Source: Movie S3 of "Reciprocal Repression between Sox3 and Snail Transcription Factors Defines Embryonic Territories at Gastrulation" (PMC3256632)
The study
The authors electroporate chick embryos at gastrulation to change the activity of the transcription factors Snail2 or Sox3, then follow cell movements near the primitive streak, the midline structure where some cells of the surface layer (epiblast) normally move inside the embryo (ingression).

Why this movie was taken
It is the Snail2 overexpression condition, to be compared with embryos given GFP alone. Stage HH2 embryos were electroporated on the left side of the epiblast with GFP plus Snail2. Green is GFP, marking electroporated cells; it is not a readout of Snail2 level, and unlabelled cells are not visible. Confocal time-lapse of a cultured embryo in one fluorescence panel, without tracks, labels, clock or scale bar. Imaging began 6 h after electroporation, at HH3+, with one image every 10 min for a stated 8 h; the file's frame count does not match this exactly. The midline is not marked in the frames.

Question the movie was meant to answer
How do cells given extra Snail2 move in relation to the primitive streak over time?

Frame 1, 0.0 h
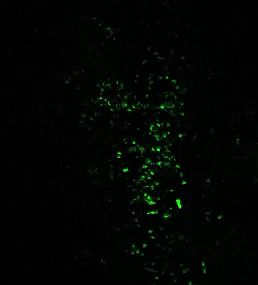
The epiblast of a gastrulating chick embryo is an epithelial sheet lying on a basement membrane. At its midline, in the primitive streak, cells normally lose that membrane and their epithelial attachments, drop inside, and migrate out as mesoderm and endoderm. Epiblast cells that stay out of the streak go on to form ectoderm, including neural tissue, and many of these express Sox3. Snail2 is a transcriptional repressor normally present in ingressing streak cells. In other systems, Snail proteins repress E-cadherin and promote epithelial-to-mesenchymal transition; in chick epiblast reports conflict, and one study found extra Snail2 insufficient to make lateral epiblast ingress (PMC4838233). Extra Snail2, given on one side, tests whether it is enough to change where epiblast cells go: toward the streak, through it, or inward without reaching it.

Six hours after electroporation, at HH3+, GFP shows that many cells have taken up and expressed the DNA. They form a mosaic of single cells, close pairs (perhaps recent sisters) and small clusters, mostly in a long band probably running roughly along the embryo's axis, with a looser arm extending sideways near one end. The gaps presumably hold unlabelled neighbours. Some cells may already have responded to Snail2, but one frame shows neither movement nor depth, and with the midline unmarked, their distance from the streak cannot yet be judged.

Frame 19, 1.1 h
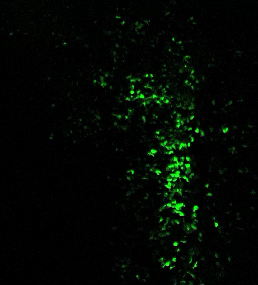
The labelled cells are converging on an axial line near the medial edge of the band, probably the primitive streak. Lateral cells and pairs cover about one and a half to two times the distance of cells near that edge, so the band packs. On the other side of the line, among some two dozen dim cells, more move the opposite way than along with the band, which whole-embryo drift alone cannot explain. The band also lengthens by about a tenth, as cells at its two ends move apart along the axis; this supports the earlier guess about its orientation.

The laterally extending arm and several cell pairs keep their arrangement as they travel, suggesting that much of the motion is flow of a coherent epiblast sheet, perhaps with streak elongation and cell loss at the midline helping to draw it in. Two dim cells running ahead of the band behave differently: they reach the line by about 0.6 to 0.9 h, fade, and appear to start back laterally, as cells dropping out of the epiblast would, although depth is not recorded. Lateral epiblast normally moves to the streak too, so the inflow cannot yet be credited to Snail2. The rising GFP probably reflects protein accumulation, though focus could contribute.

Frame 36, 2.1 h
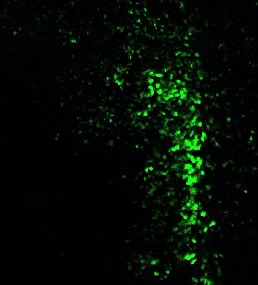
Labelled epiblast is still flowing into the presumed streak, now visibly from both sides. Cells within about a dozen cell widths of the medial border travel roughly 1.6 times as far as cells at it, so the band packs into a compact column. The most lateral cells slow and barely match the border, and by the end of the interval the packing has eased. Several labelled cells across the line move toward it, so extra Snail2 has not obviously redirected the medial flow. Most groups still keep their neighbours, as expected of cells in the sheet. The axial lengthening seen earlier has not continued.

The two dim cells that turned at the line do not share this flow. Their paths, traced by the study's authors on this recording, slip back past the incoming column, and by the end the cells lie about three cell widths lateral to the border. That fits cells moving beneath the sheet, though within the crowded column they cannot be resolved singly. A bright cell approaching from the opposite side dims while most others brighten. It may be sinking out of the focal plane as it ingresses, but dilution or a focus shift could do the same. The many faint cells now visible laterally probably reflect accumulating GFP; mesoderm migrating below cannot be excluded.

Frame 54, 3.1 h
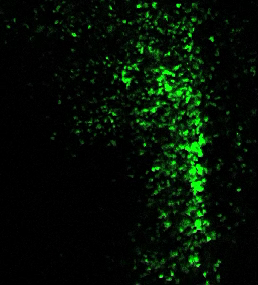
Labelled cells are still converging on the presumed streak, where they now pack against a straight medial border. A row of cells that jutted sideways from the column has merged into it, yet the border barely advances and little label spreads beyond it. Cells must therefore be stacking, spreading along the axis or sinking. Cells across the line still approach from the other side. Axial stretching, absent in the last interval, is visible again, though weaker than at first: cells near the arm end move one way along the axis, while clusters and a pair in the column move the other. This fits convergence and extension, known from normal chick streak formation.

Outward traffic begins to show. The two cells that had reached the line and turned back now travel laterally through the distal half of the column and end about seven or eight cell widths from the border, while the sheet around them is almost still. This is what newly ingressed mesoderm would do, although the movie has no depth. A few of the most lateral cells also drift slowly away, separating from neighbours that still move inward; they may lie in epiblast stretching as the blastoderm spreads. With extra Snail2, labelled cells mostly still move toward the streak, and no Snail2-specific effect is demonstrated.

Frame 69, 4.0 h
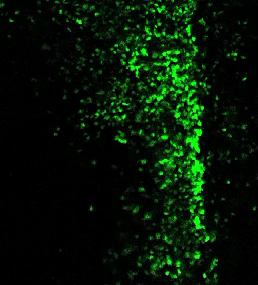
A second population is now moving out against the epiblast flow, the strongest sign so far that labelled cells have ingressed. Cells enter the formerly empty territory lateral to the column; one bright pair, clear by about 3.7 h, then moves steadily away from the streak while nearby epiblast groups continue toward it. Opposing paths in one area are hard to explain in a single coherent sheet, so these cells are probably mesoderm crawling beneath it. Several look diffuse, as deeper cells would, although rising GFP or a focus shift could reveal some of them. Two of those beside the distal half of the column are, by their traced paths, the cells that reached the line early and turned back, so at least some probably passed through the streak. For the others, direct ingression through lateral epiblast remains possible.

Epiblast near the arm end still moves medially and along the axis, while the distal column stays almost fixed, so the axis keeps lengthening from one end. Cells across the line still approach it. The outward drift of the outermost cells did not persist; several now edge inward. Without the GFP-only comparison, none of this can be assigned to Snail2.

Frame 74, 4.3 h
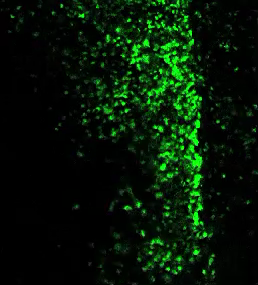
Labelled cells are leaving the streak side more clearly, and they now behave like individual migrants rather than a sheet. An isolated cell beside the distal half of the column and another nearer the arm move steadily outward, several times faster than neighbouring epiblast cells edge inward. The bright pair followed earlier also continues outward. Near the column, a loose group is spreading laterally, and some of its cells look drawn out, as crawling mesenchyme often does, though the resolution cannot show protrusions. This group includes the two cells traced back to the streak line, which strengthens the case for mesoderm moving beneath the epiblast after passing through the streak; where the other migrants ingressed is not known.

The epiblast flow persists above it: cells across the line still approach, and the far lateral pair creeps inward. Arm-end cells advance along the axis more than the distal cluster, so the axis is still extending. The column stays densely packed, so any exit has not visibly depleted it; incoming cells may be replacing those lost. Normal mesoderm also migrates outward, so a Snail2 effect remains unproven.

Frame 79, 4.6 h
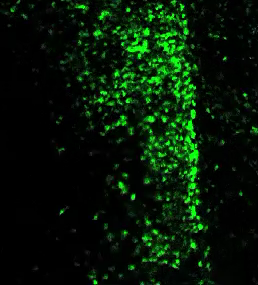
The ingressed-looking population keeps spreading away from the presumed streak, each cell on its own path. The isolated migrant beside the distal column advances outward again and now looks drawn out along its route, as a polarised crawling cell would, though a true protrusion cannot be resolved. A second cell between it and the column follows a similar course; its traced path leads back to the streak line. Farther toward the arm, another cell heads outward past the far lateral pair, which edges medially relative to the column. Such opposite paths close together fit mesoderm beneath epiblast better than one stretching sheet.

The whole labelled field also shifts along the axis and slightly sideways, probably embryo drift, so motion is best judged against the medial border. By that measure epiblast still converges from both sides. Arm-end cells move along the axis distinctly farther than the distal cluster, so axial extension continues at about its earlier pace. The column remains packed. How many of the migrants passed through the streak, and whether any owe their exit to Snail2, is still unresolved.

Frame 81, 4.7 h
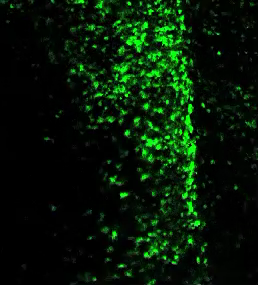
The lateral migrants go on separating from the epiblast flow. Against the medial border, which shares the continuing whole-embryo drift, the far lateral pair edges inward while a nearby single cell moves well outward, so neighbours again travel opposite ways. Beside the distal column, a bright cell group and its neighbour also appear to shift laterally, and a cluster on the arm's distal side seems to loosen as it goes. This fits mesoderm spreading beneath the epiblast, although crowding makes some identities uncertain.

The isolated distal migrant still advances outward but is now dimmer and rounder. Its drawn-out shape last time was therefore transient: a retracting cell or a change in depth or focus could explain this, and it is weak evidence for sustained polarity.

Cells across the line still approach, and the column stays dense, so inflow continues alongside outward migration. Normal gastrulation could produce both; no Snail2 effect is yet separable.

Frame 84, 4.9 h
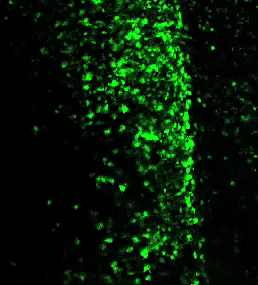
Labelled cells continue to spread away from the presumed streak as individuals, and the movement now extends along much of its length. Judged against the medial border, which carries the whole-embryo drift, the bright lateral migrant moves farther out while the nearby far lateral pair edges inward. Several separate cells beside the distal column also move outward, and diffuse cells at the arm's outer fringe appear to do so too. This fits a broad front of mesoderm beneath the epiblast, and means the arm should no longer be treated as wholly coherent epiblast.

Migration is uneven: the distal migrant followed earlier probably slows, barely outpacing the drift, if it has been re-identified correctly. Such pauses are common in crawling mesenchyme.

Cells across the line still approach, and the column stays packed with little sign of axial extension in this step. The front could be normal mesoderm; for most of these cells the point of ingression, and any Snail2 contribution, remain unknown.

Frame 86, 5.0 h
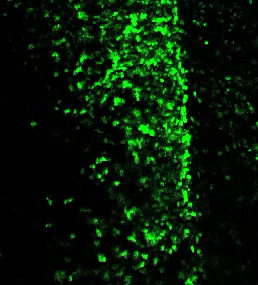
Labelled cells keep leaving the presumed streak, and many now look drawn out, as crawling mesenchyme can. After allowing for the whole-embryo drift carried by the medial border, several cells at the arm's outer edge and bright cells beside the distal column move outward, while the distal axial cluster barely shifts. Of two isolated cells lateral to the column, both lengthen but only one clearly advances, so shape alone does not predict progress.

Within the arm, adjoining clusters now form an oblique strand running outward. Mesoderm cells can migrate in contact with one another, so this may be a loose stream, but it could also be labelled cells overlapping at different depths or a focus change. If it is a stream, these cells are not moving purely as individuals.

Cells across the line still edge toward it, and the border stays straight and packed, so convergence probably continues above. Neither the ingression site nor a Snail2-specific effect is any clearer.

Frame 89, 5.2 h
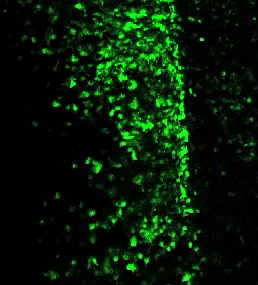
Cells in the lateral population continue to move away from the presumed streak. After subtracting the shift shared by the medial border, the bright cell at the arm's distal edge moves clearly outward, its inner neighbour less so, and one of the isolated cells beside the distal column probably advances too. This still fits mesoderm crawling beneath the epiblast.

The oblique strand described last time has broken into separate clumps and compact cells, so it was more likely a chance alignment or overlap at different depths than a stable stream. Many cells that looked drawn out are also rounder again. Such a widespread reversal in one step suggests brief shape changes or a focus or motion effect, and makes elongation poor evidence for directed crawling here.

Labelled cells across the line still gain on the border, moving more than twice as far toward the midline as it drifts, so inflow from that side has not paused. The column remains packed and straight, giving no sign of net depletion. A Snail2 effect still cannot be isolated.

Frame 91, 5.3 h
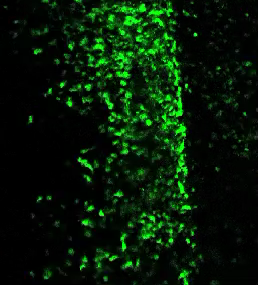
Labelled cells keep spreading away from the presumed streak while others still feed toward it. Relative to the medial border, which carries the shared drift, cells at the arm's distal edge move outward together, as does the bright group beside the distal column. That group is now stretched obliquely, and a nearby cell has a thin tail pointing back toward the column. The shape suggests a crawling cell with a trailing rear, but earlier elongations vanished within a frame or so.

Cells across the line again gain on the border at the pace of the last interval. The border holds its shape and nearly all its brightness, while some bright clumps between it and the arm have broken up or dimmed, leaving sparser patches: label in a strip beside the border drops by about a tenth after allowing for drift, the first net loss there. Cells dispersing within the mesoderm could produce this, as could a change in depth or focus. Two-way traffic therefore continues, with no further exit from the streak line resolvable and still no way to credit Snail2.

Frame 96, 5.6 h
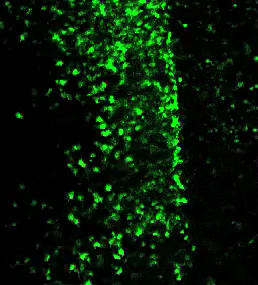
Labelled cells continue to disperse away from the presumed streak, increasingly as separate cells. Measured against the medial border, which carries the embryo drift, outer-fringe arm cells, the isolated cell beyond its distal edge and a pair beside the distal column all move outward. The obliquely stretched group near that pair has come apart into several compact cells, and its neighbour's thin tail is gone. That shape was therefore probably several touching cells rather than one polarised crawler, which corrects the last note's suggestion.

The distal axial cluster is also looser, with cells spread over a wider area, as would follow if mesoderm were leaving a crowded region, although a change in depth could contribute. Across the line, a bright isolated cell again gains on the border while another merely keeps pace, so inflow continues unevenly. The border stays straight but looks thinner and more beaded in places. This could mean local cell loss into the interior, or a focus change; neither ingression nor a Snail2-specific effect is shown.

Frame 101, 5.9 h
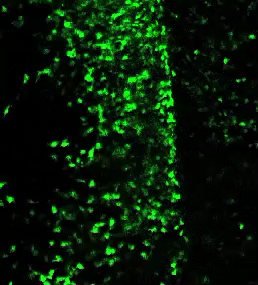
Labelled cells continue to leave the presumed streak while others still feed toward it. After allowing for the drift shared by the medial border, a cell beside the distal column moves well outward and ends alongside another. Two far-lateral cells near the distal end brighten as they go the same way, and the isolated cell beyond the arm also advances. The whole field is still early in the interval, probably a repeated image, so this is not a migratory pause.

Cells across the line gain on the border, so inflow persists. The border looks clumped in its middle stretch, but its label has dropped by a further seventh or so, which supports local cell loss into the interior, with focus or protein dilution as alternatives. Bright clusters, one now a ring around a gap, occupy the formerly sparse zone between border and arm without raising its total label. They may be mesoderm regrouping on its way out, but a depth or focus change could also reveal them. Migration now reaches farther laterally, yet depth is not recorded and Snail2's contribution remains unseen.

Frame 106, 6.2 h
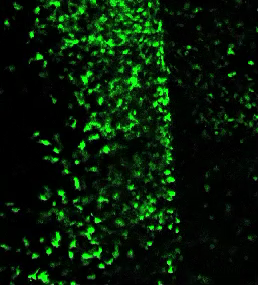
Labelled cells are dispersing faster the farther they are from the presumed streak, as expected of an expanding mesodermal front. The two bright cells lateral to the column's middle move outward at three to four times the border's drift. A cell beside the distal column moves out about three times as far as the border, and the nearby cluster less. The far-lateral distal cells brightest last time have apparently left the field. One arm-side cell instead travels mainly along the axis, keeping a short trailing tail, so routes differ. The ring-shaped cluster breaks up, suggesting temporary contacts or overlap.

Clumps along the medial border keep nearly the same arrangement while lateral cells reshuffle. That weakens my earlier idea of replacement there: these cells may be held at the midline. Across the line most labelled cells still gain on the border, about as fast as before, but a few appear to move away, perhaps mesoderm migrating on that side too. Ingression and any Snail2 effect remain unresolved. The field is unchanged early on, again probably a repeated image.

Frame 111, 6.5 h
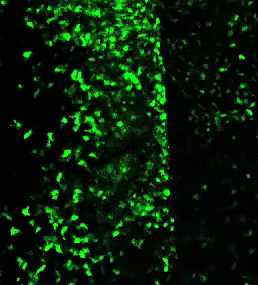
Labelled cells keep dispersing, and the population is dividing into cells held near the midline and cells that leave. The two bright migrants lateral to the column's middle again travel three to four times the border's drift, at a similar pace throughout. Routes fan out: these two also move toward the arm end, while a cell beside the distal column heads outward and the opposite way along the axis. Such spreading is typical of mesoderm, though what directs it is unknown.

Meanwhile the border clumps and distal medial cluster largely share the drift. The zone between the middle border and migrants looks sparser, suggesting that local departure exceeds replacement, though faint diffuse label there may mean cells out of focus.

One migrant goes from long to round to long without stalling, so rounding need not be a pause. Across the line, several cells gain on the border but one recedes, consistent with epiblast and mesoderm superimposed. Ingression and Snail2's role remain unresolved.

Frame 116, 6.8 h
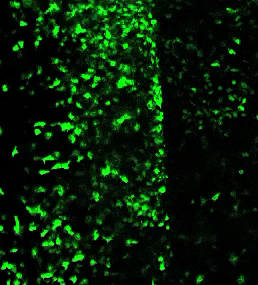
Labelled cells keep dispersing laterally, and a group beside the distal half of the column now stretches outward, roughly perpendicular to the axis. Several become long and parallel late in the interval, as mesenchyme crawling along a shared direction might. Round neighbours make simple image stretching less likely, but abrupt reshuffling prevents reliable matching to earlier cells, and previous elongations were brief.

The two bright lateral migrants, if correctly re-identified, move out about three times as far as the border drifts, but now away from the arm end. Their earlier axial heading was therefore not fixed.

The border clumps again share the drift, consistent with cells held at the midline. Beside them, diffuse label gives way to compact bright cells, so the sparse zone noted last time partly reflected depth rather than depletion.

Across the line, many cells still gain on the border, while one brightening, lengthening cell moves steadily away, strengthening the case for mesoderm there. Its origin, the ingression route and any Snail2 effect remain unresolved.

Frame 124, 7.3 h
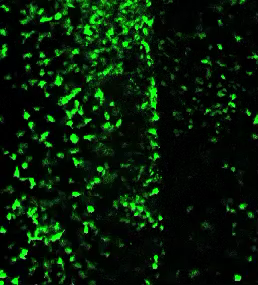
Labelled cells keep moving away from the presumed streak, and the zone between the middle of the medial border and the lateral migrants is emptying. The large bright groups there have gone; a pair at its outer edge, if correctly matched, moves outward about three to four times as far as the border drifts, its members separating. The clearing persists and widens across successive images, so net departure now seems more likely than last time's depth explanation alone, though faint diffuse label may still be deeper cells.

The long parallel cells beside the distal column give way to scattered, mostly compact cells, so that common orientation was another brief state or chance contact. The border clumps and distal medial cluster keep their pattern, consistent with midline retention.

Across the line, a cell group keeps its arrangement while gaining on the border, as epiblast flow would; the lengthened cell there probably still recedes. Ingression and Snail2's contribution remain unresolved. The field is unchanged early on, probably a repeated image.

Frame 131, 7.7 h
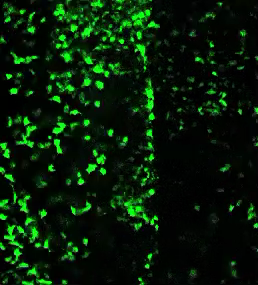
Labelled cells go on leaving the streak side, and the cleared zone beside the middle of the medial border now widens and reaches toward the distal column. A crowded far-lateral group moves steadily outward, about four to five times as far as the border drifts, while its members rearrange. Cells that advance together yet exchange neighbours fit mesenchyme better than a sheet. One compact group of four or five cells beside the distal column barely outpaces the drift late on, so departure is uneven. Shapes switch between long and compact within one image, so they are still a poor guide to heading.

The border clumps and distal medial cluster keep their pattern, strengthening the idea of midline retention. Since the zone beside them empties, few labelled cells are probably being resupplied from the medial side, though deeper cells may be missed.

Across the line, a cell group travels two to three times the border's drift with its arrangement largely intact, so epiblast-like inflow persists. Ingression remains unseen, and separating Snail2's effect needs the GFP control.

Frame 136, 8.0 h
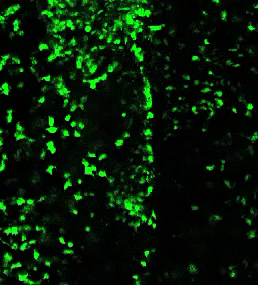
Labelled cells are still leaving the streak side, and the cleared zone beside the middle of the medial border has widened again. Cells at its outer edge move outward about four to five times as far as the border drifts. Departure stays uneven: the compact group beside the distal column barely advances. Its cells briefly line up as an arc and then separate, so that long shape was probably touching cells. Thin processes among far-lateral cells are equally short-lived.

One small cell inside the cleared zone, if correctly matched, travels along the axis toward the arm end, so the zone is still crossed by migrants.

The border clumps and distal medial cluster keep their pattern, and the column does not lengthen, suggesting axial extension has paused. Across the line, a group gains on the border with its arrangement kept, and one isolated cell gains much more.

Cells given extra Snail2 therefore show streak-ward inflow, midline retention and outward migration together. For two early cells the path runs to the streak line and back out, as ingression at the streak would produce, but sinking itself is unseen, and only the GFP control can reveal what Snail2 changed.

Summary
In the chick gastrula, epiblast flows to the midline streak, where cells normally undergo epithelial-to-mesenchymal transition, ingress and migrate out as mesoderm and endoderm. At 0 h GFP marks a mosaic of epiblast cells that received Snail2. From about 1 to 3 h, labelled cells, many keeping their neighbours, converge on a line that is probably the streak. They pack into a column with a straight medial border, while the axis intermittently lengthens. Two dim cells ahead of the band reach that line by 0.6 to 0.9 h, turn back, and lie seven or eight cell widths lateral to it by 3.1 h. From about 3.7 h, more cells move outward while nearby cells still move medially, suggesting mesoderm beneath epiblast. Outward movement spreads along the column by 5 h and reaches far laterally by 6.2 h, exceeding the embryo drift carried by the border. Label beside the middle of the border falls from about 5.3 h, to roughly half its peak by 8.0 h, and the zone looks empty from 7.3 h, implying that departure exceeds resupply. A thin row at the midline and a distal medial cluster remain. Across the line, inflow continues throughout while a few cells recede late. GFP also brightens, probably through protein accumulation.

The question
The movie answers this largely, but not for Snail2 alone. Labelled cells given extra Snail2 first move toward the presumed streak and collect beside it (0 to 4.3 h). Many then spread away laterally as loosely associated individuals (5.2 and 6.2 h), leaving a cleared zone and a retained midline row by 8.0 h. Two early cells, whose paths the authors traced on this recording, go to the line and back out, which favours passage through the streak. Depth is missing, few cells can be matched throughout, and for the rest direct lateral ingression is not excluded; another chick study found extra Snail2 insufficient to make lateral epiblast ingress (PMC4838233). In the companion movies, three of four traced GFP-only cells also converge, turn near the streak and move out, so this sequence is not itself a Snail2 effect. With extra Sox3, labelled cells also gather at a straight border, but almost none move outward (4% or fewer of matched cells, against up to about 40% here). Extra Snail2 thus leaves streak-ward movement and exit intact; the GFP-only file holds too few distinct images to compare their number or timing.

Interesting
First, a midline row and a distal medial cluster persist while neighbouring cells leave (6.2 to 8.0 h), although the row loses about a third of its label between 5.3 and 6.5 h. They may be streak or node-region cells, or epiblast that has not ingressed; the retention is fairly clear, the identity is not. Optical sections with laminin, E-cadherin and Snail2 staining would distinguish these.

Second, the medial zone empties without visible refilling. The supply of labelled epiblast may be exhausted, or the cells may have become deeper. I am moderately confident of net departure. Photoconverting lateral epiblast and imaging in three dimensions, beside GFP-only embryos, would test this.

Third, label across the line becomes more conspicuous although one side was targeted, and some of it moves away late. DNA spread or delayed GFP accumulation is likely, since some label was there at 0 h and most of it moves toward the line; mesoderm crossing the midline is possible but weakly supported. Photoconverting electroporated cells on one side, and tracking them in depth with the midline marked, would show whether any cross.

